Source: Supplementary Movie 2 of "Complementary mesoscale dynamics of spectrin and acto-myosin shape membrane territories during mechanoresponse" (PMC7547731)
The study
The authors image βII-spectrin, a protein of the membrane skeleton, together with actin in cultured mammalian cells, and follow both while the cells change shape or are mechanically challenged.

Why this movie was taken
It films live mouse embryonic fibroblasts spreading on microprinted adhesive fibronectin lines (red) separated by passivated, non-adhesive surface (black), so parts of the cell edge lie over surface it cannot stick to. No drug treatment is mentioned. Green is GFP-βII-spectrin, magenta is RFP-actin. The opening has two views of the same field: TIRF (left; only the part close to the glass) and EPI (right; ordinary wide-field fluorescence). By the end the layout is a TIRF view on the left and zooms on the right (merge, then GFP-βII-spectrin and actin in inverted grey, dark = more signal), labelled "late spreading phase". The file seems to join several clips, so the clock in seconds may restart; the frame interval is not known for certain. Scale bar 20 µm.

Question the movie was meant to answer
Where are βII-spectrin and actin, relative to each other and to the cell edge, as cells spread over adhesive and non-adhesive surface?

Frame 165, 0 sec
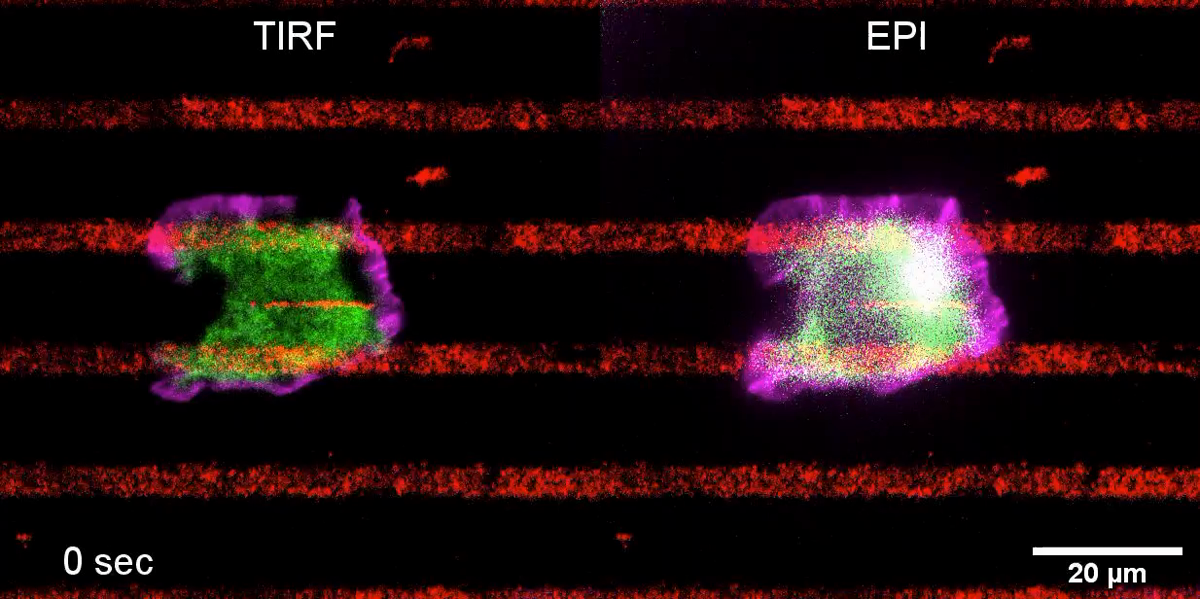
A mouse fibroblast is spreading across two fibronectin lines, bridging a gap of about 12 µm where its integrins have almost nothing to bind except a thin stray streak of fibronectin. In spreading fibroblasts generally, Arp2/3-driven actin polymerization pushes the lamellipodium outward, integrin adhesions anchor it, and myosin contraction pulls back, so an unanchored edge can bow inward. βII-spectrin pairs with αII-spectrin into long, flexible tetramers that crosslink short actin filaments beneath the membrane and help it bear mechanical load. The experiment asks whether this skeleton accompanies the actin that drives the edge or occupies separate cortex behind it, and whether adhesion matters.

The cell is already partly spread and the two proteins are largely segregated: GFP-βII-spectrin fills the central ventral cortex, over lines and gap alike, while RFP-actin dominates a rim a few micrometres wide that is poor in spectrin, probably lamellipodium. That rim also projects over non-adhesive surface. At its upper border, actin continuous in EPI is interrupted in TIRF, so part of the sheet is probably lifted off the glass. On the opposite side from the bulging rim, the ventral surface curves inward between the lines, and spectrin reaches this border without a prominent actin rim. The bright EPI mass is probably the thick cell body.

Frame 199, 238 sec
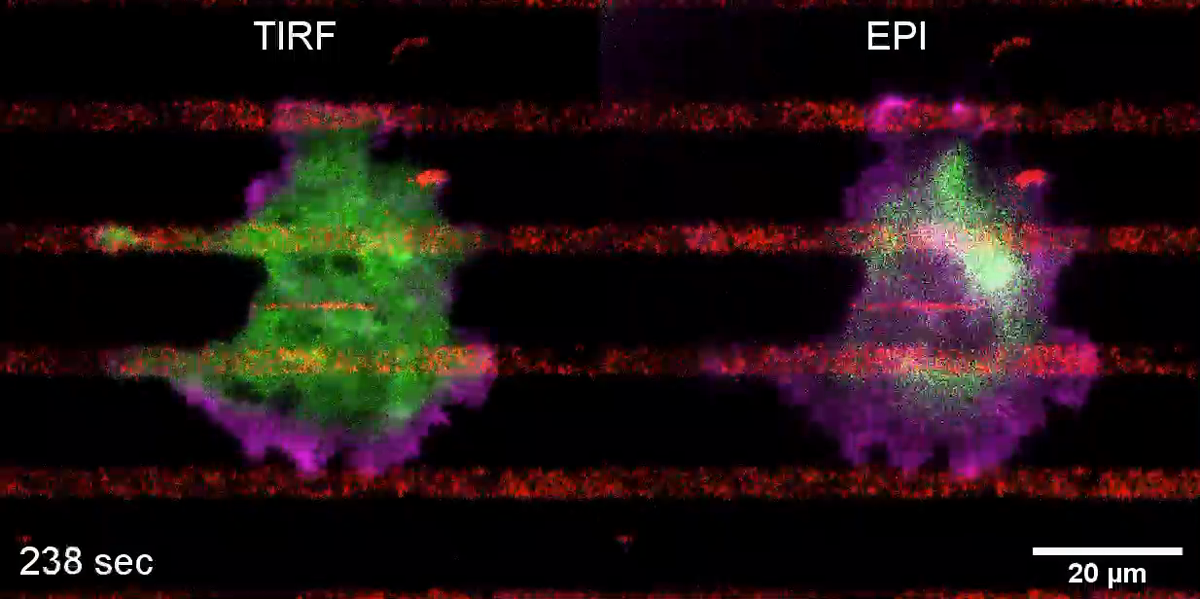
The fibroblast has used actin-driven protrusion to cross non-adhesive gaps, and its spectrin cortex has advanced behind. The upper lamellipodium advances about 13 µm: a narrow actin-rich tongue touches the next fibronectin line by about 155–170 s and broadens on it by 200 s, where new integrin adhesions probably secure it. Endothelial cells also cross 8 µm gaps with filopodia first (PMC7511357). Spectrin arrives on that line roughly 40 s after actin. Opposite, spectrin-poor actin sheets just reach the border of another line. Early on, TIRF shows a dark band between spectrin and the actin rim that EPI shows bridged by actin, so the sheet probably arched off the glass. Spectrin later fills most of this zone, leaving small dark pockets. Near the upper line it also advances in EPI, so settling of membrane onto the glass cannot be the whole explanation; new assembly or cortical flow could contribute.

Adhesion seems to decide which protrusions last. The bulging lamellipodium between the two original lines grows about 11 µm by 84 s, loses about 5 µm by 112 s, partly re-forms near 154 s and shrinks again by 182 s, probably under myosin tension. Spectrin behind it moves about 8 µm outward over the same gap and stays there, so the cortex persists where the sheet does not. Along one original line, a thin process extends about 7–8 µm with spectrin at its tip, so spectrin is not always excluded from ends.

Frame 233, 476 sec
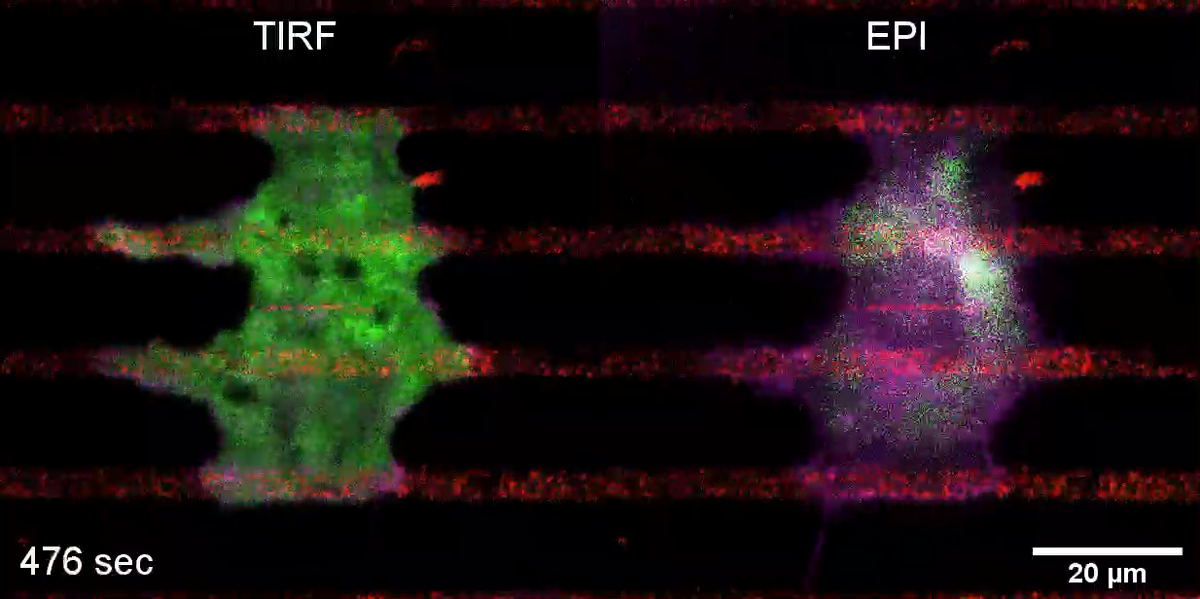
The fibroblast moves from broad, actin-led protrusion toward a tension-shaped outline held by its adhesive lines. The lower actin sheet gains the fourth line by about 250 s, and its unsupported flanks retreat, first on one side and by about 315 s on the other, leaving inward arcs between anchored points. Probably integrin adhesions hold the line-borne edges while myosin and membrane tension pull the free ones in, supporting the earlier adhesion argument.

βII-spectrin follows with only a short lag: its TIRF signal moves 8–9 µm farther across the new bridge, mostly by 280 s, and half-fills the fourth line about 30 s after actin arrives there, then rises slowly until 476 s. By then little distinct actin rim remains, so spectrin lies close to both curved and anchored edges; probably the lamellipodia have shrunk and been replaced by spectrin-bearing cortex, although RFP bleaching could exaggerate the loss.

From about 295 s, a thin actin process without detectable spectrin projects beyond that line, reaching more than 10 µm by 357 s. It shows in EPI but not TIRF, so it is probably a filopodium-like extension held above the glass.

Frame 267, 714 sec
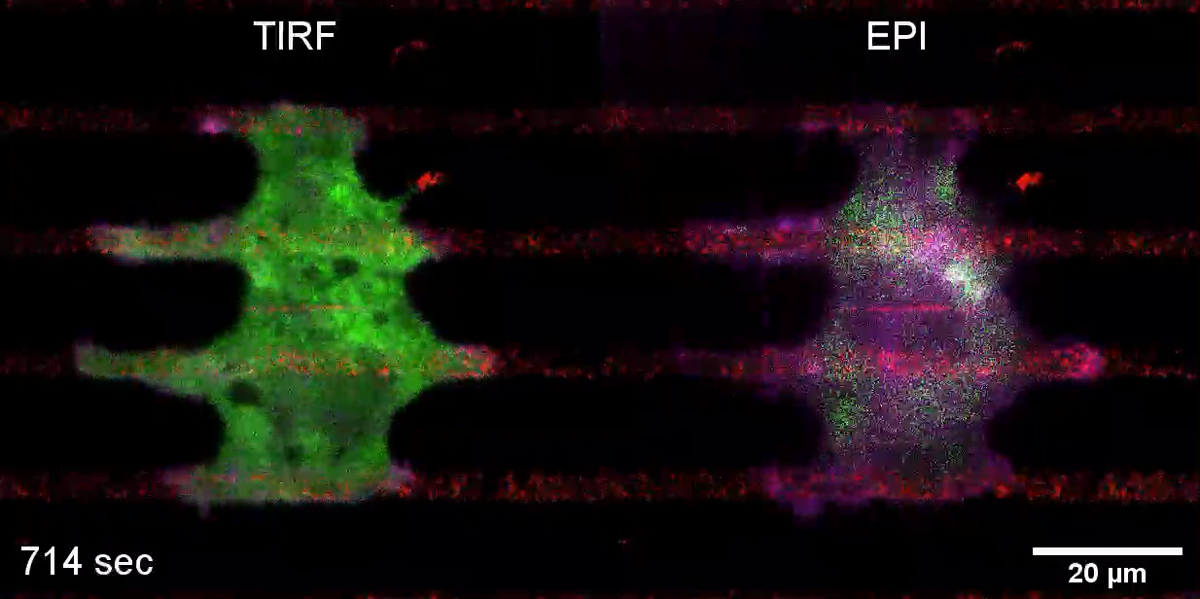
The fibroblast is now redistributing along its adhesive lines rather than gaining new ones. Its process on the third line lengthens by about 3 µm; actin at the tip peaks around 570–630 s and then falls, while βII-spectrin there rises steadily and by 714 s is nearly as strong as in the older shaft, repeating the actin-first, spectrin-later order. Actin-rich tips also form at the outer lines' margins and on the third line's opposite process, probably local Arp2/3-driven growth stabilized by integrins.

Protrusions without adhesion still fail. An actin-rich, spectrin-poor bulge over the middle gap at 553 s is gone by 595 s, and a sheet near the second line at 672 s, wide in EPI but showing only its base in TIRF and so probably raised, is gone by 714 s. The filopodium-like process also disappears by 595 s.

The bridge to the top line narrows, probably under myosin and membrane tension. Beside it, an actin lobe reaches a stray fibronectin patch around 530–575 s and withdraws by about 600 s, leaving a thin spectrin-bearing strand attached, resembling a retraction fibre. Spectrin therefore remains in cortex that is being pulled, as well as following advancing actin.

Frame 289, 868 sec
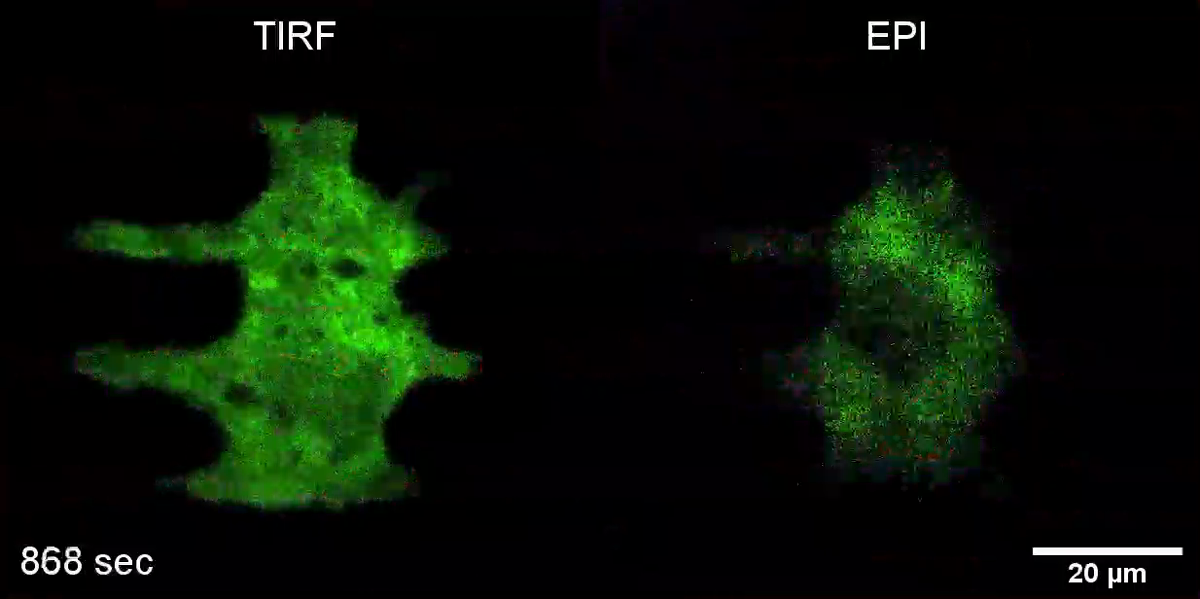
The fibroblast is remodelling an established footprint: actin still makes short-lived protrusions, while most spectrin-bearing cortex persists. At 742 s, spectrin-poor actin sheets swell beside the second line and along the fourth. The former has largely withdrawn by 791 s and the latter have shrunk by 819 s, so even sheets at adhesive lines can be transient. A thin strand reconnects with the stray fibronectin patch by 819–840 s, probably left as the sheet withdrew.

The spectrin cortex can also thin again: as an actin-rich lobe re-forms at the end of the long third-line process after about 800 s, spectrin there falls by roughly a third, reversing the earlier filling. Meanwhile spectrin advances about 2 µm farther along the second-line process. The bridge to the top line narrows from about 13 to 10 µm, probably under myosin and membrane tension, and the opposite third-line process loses its actin-rich tip and shortens by about 2 µm.

Actin and fibronectin signals vanish together at 868 s, so those channels have dropped out rather than actin disassembling. In spectrin alone, EPI shows a dim central region, probably the nucleus, while TIRF shows spectrin continuing beneath it.

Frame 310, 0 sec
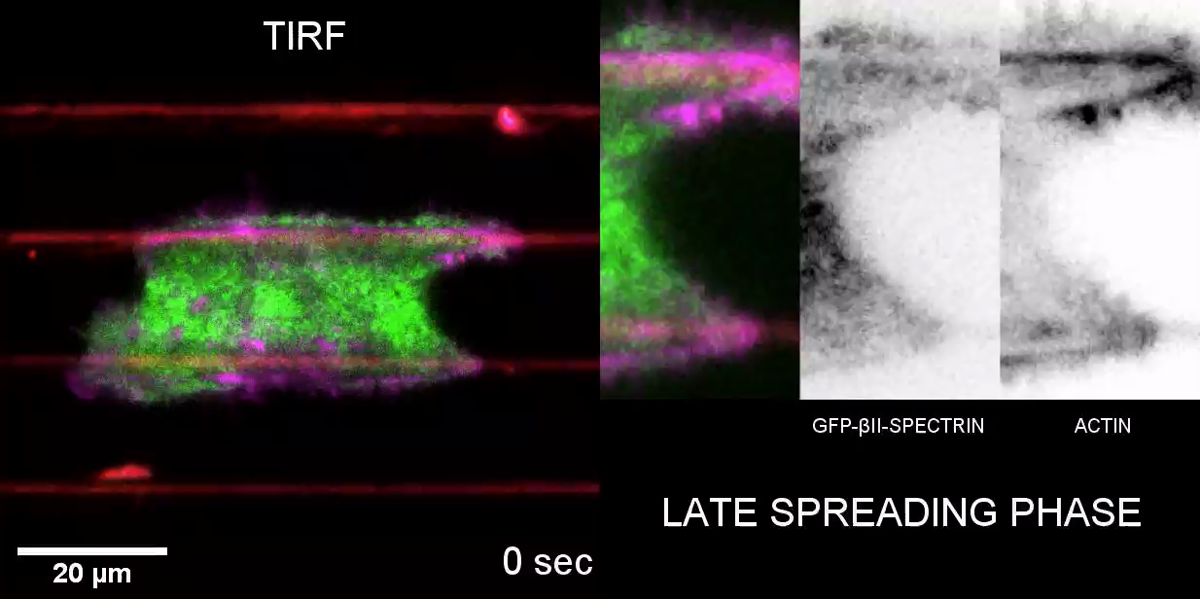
A different fibroblast, in the late spreading phase, now holds two neighbouring fibronectin lines and spans the non-adhesive gap between them; the clock has restarted, so differences from the last cell are not changes over time. One free edge curves inward between two line-borne tips, the shape expected if integrin adhesions anchor the tips while myosin and membrane tension pull the unsupported margin.

The two proteins divide this cortex. GFP-βII-spectrin is densest over the gap and continues close to the curved edge, where actin is weak and forms no prominent rim. RFP-actin instead concentrates along the lines and in their tips, with straight bundles converging on one tip, probably adhesion-linked stress fibres; spectrin is weaker there, but not absent. Actin clumps beside this tip and fine outward spikes along the adjacent line suggest local assembly, perhaps ruffles and filopodia. Whether the curved edge is advancing, retracting or balanced cannot be judged from this first view.

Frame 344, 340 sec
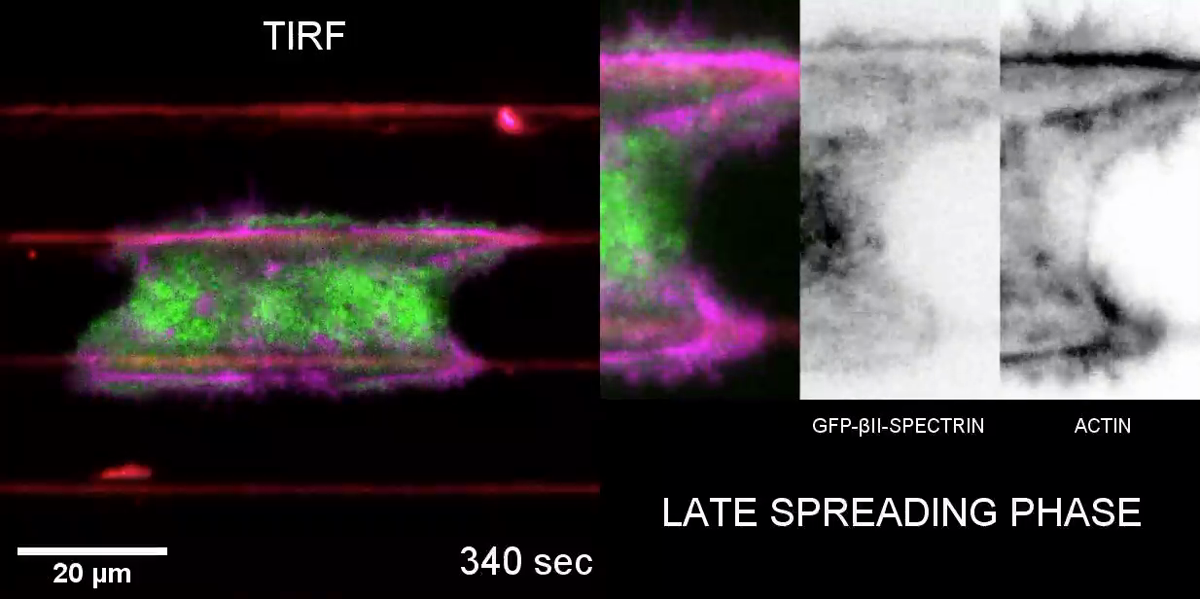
The fibroblast is reinforcing its unsupported edge with actin while still creeping forward. From about 110 to 170 s, RFP-actin gathers into a straight bundle running from the lower anchored tip up into the curved margin; it thickens by 280 s. The clumps beside the upper tip merge into a similar bundle, so my earlier guess of ruffles there looks less likely. By 340 s a thin actin arc links the two sides. Such arcs in other cells are contractile actomyosin cables strung between adhesions; myosin is not imaged here, so tension is inferred.

The arc nonetheless moves outward: the gap-spanning edge advances roughly 2–3 µm as the upper-line tip extends by about 2 µm, probably carrying its anchorage forward. Membrane settling into the TIRF zone could contribute. At the cell's opposite end, the upper-line corner extends about 3 µm while a broad spectrin-bearing fan around the lower line draws in by about 2 µm, so that ragged end also begins to tighten between two anchors.

The dense GFP-βII-spectrin domain advances only about 1 µm, so the arc pulls ahead of it and leaves weaker spectrin in the strip between. Spectrin does not concentrate in the bundles. The segregation therefore persists: actin along anchored and cable-like edges, spectrin across the gap between them.

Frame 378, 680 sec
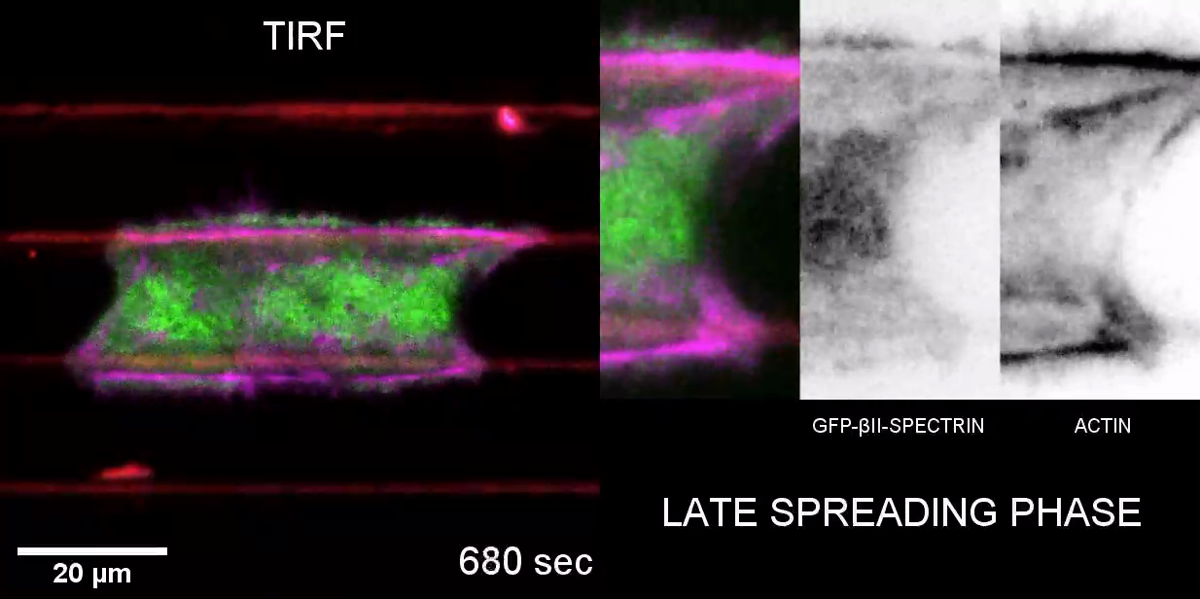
The fibroblast's unsupported edge is approaching a balance between protrusion and tension. The margin over the gap creeps outward by roughly 2 µm, nearly all before about 570 s, then slows sharply while the line-borne tips barely extend. From about 510 s, RFP-actin forms a separate bundle running from the upper tip into the curved margin, probably a new load-bearing cable anchored at that tip's adhesions. Elsewhere along the arc actin stays faint, and the lower bundle loosens into a triangular web, so my earlier picture of steady reinforcement holds only near the upper anchor. The cell's opposite free edge also moves out by about 2 µm between its corners and straightens into a taut margin.

Fine actin spikes beside both lines diminish while the main bundles persist. Protrusive actin is probably declining, although RFP bleaching could hide the thinnest structures.

GFP-βII-spectrin now catches up with ground gained earlier: between about 340 and 500 s it fills the upper part of the gap, where the actin margin had already advanced, and the near-edge cortex becomes one broader, more even domain. That domain advances about as far as the arc does in this interval, so it keeps trailing, ending roughly 1.5–3 µm behind the edge with weaker spectrin between, and it remains weak in the actin bundles.

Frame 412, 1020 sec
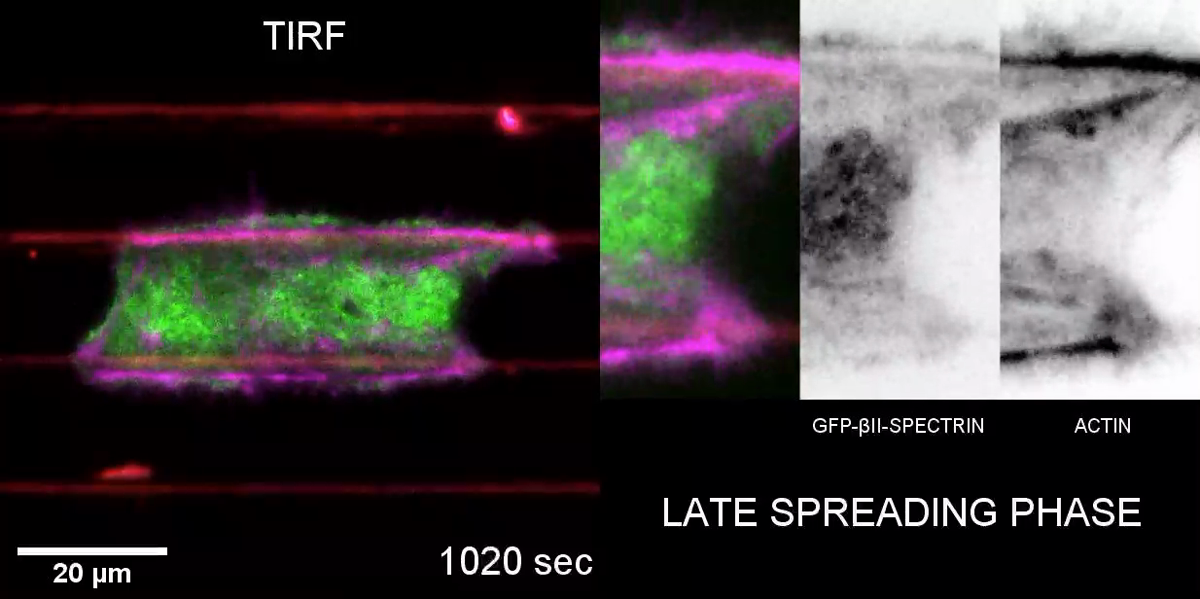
The fibroblast's free edge is close to balance, while the cortex behind it keeps reorganizing. The arc over the gap creeps out by less than 1 µm, and the upper-line tip extends about 1–2 µm, mainly after 900 s, and becomes blunt and rich in actin, probably local polymerization stabilized by integrins. At the cell's opposite end, the upper-line corner draws in by about 1 µm.

RFP-actin consolidates into the inner upper bundle, which lengthens inward by roughly 3 µm as nearby actin clumps appear to join it, probably a maturing stress fibre. The separate bundle in the curved margin shortens but is still present at 1020 s, shifted slightly outward with the edge, consistent with a lasting cable that moves with the margin it borders.

The upper part of the dense GFP-βII-spectrin domain advances about 1 µm, mostly between 850 and 960 s, briefly narrowing the gap to the edge, and its signal peaks around 960–1050 s. Weaker spectrin also builds up in the wedge between the two upper bundles, filling space between actin cables rather than joining them.

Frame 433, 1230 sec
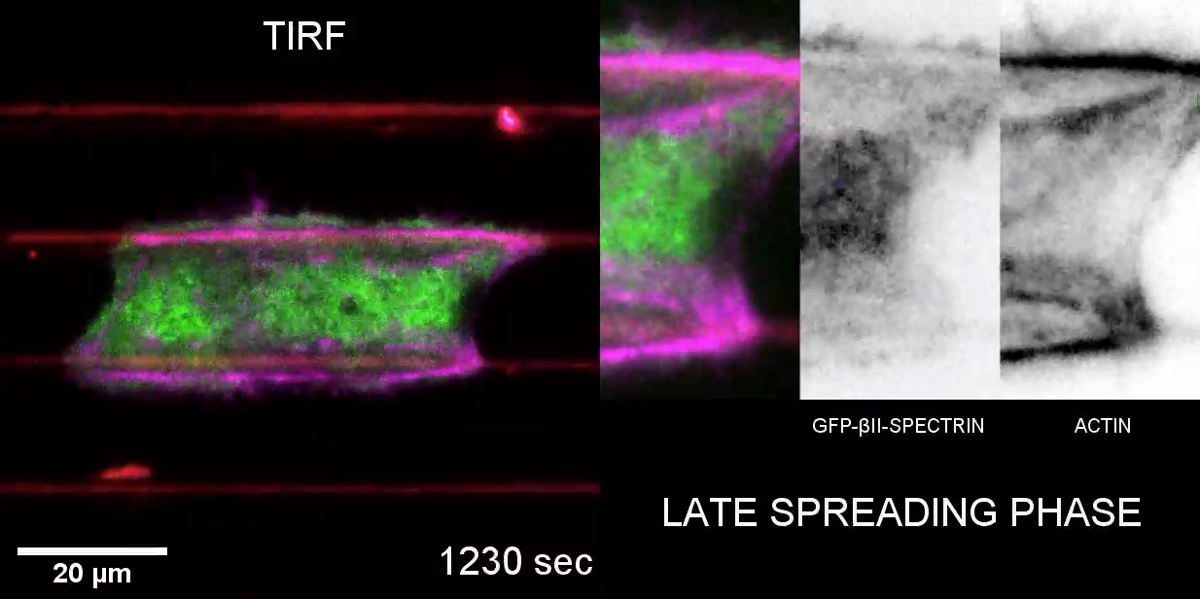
The fibroblast shifts from tip extension to tightening its anchored outline. Its upper-line tip gives back about 1–1.5 µm, tapering from blunt to pointed by about 1090 s, so the earlier growth there was not lasting; myosin tension probably outweighed polymerization. The lower tip barely moves, but from about 1130 s its loose RFP-actin web condenses into a dense wedge where bundles converge, probably local contraction or assembly at adhesions. At the opposite end, the lower-line corner creeps out by about 1 µm after 1190 s.

The gap-spanning margin becomes a smoother arc and still gains roughly 0.5 µm, so it is nearly but not fully arrested. The marginal cable near the upper tip weakens around 1100–1130 s, and a thinner line of actin follows the arc from about 1160 s, probably remodelling of the same structure.

GFP-βII-spectrin's dense domain stops advancing and keeps its patchy texture, so the edge draws slightly farther ahead of it. Spectrin goes on accumulating in the wedge between the upper bundles, by about 15%, but falls by a similar fraction in the lower tip as actin condenses there. The dense domain loses only a few per cent, so bleaching alone does not explain this sharper segregation.

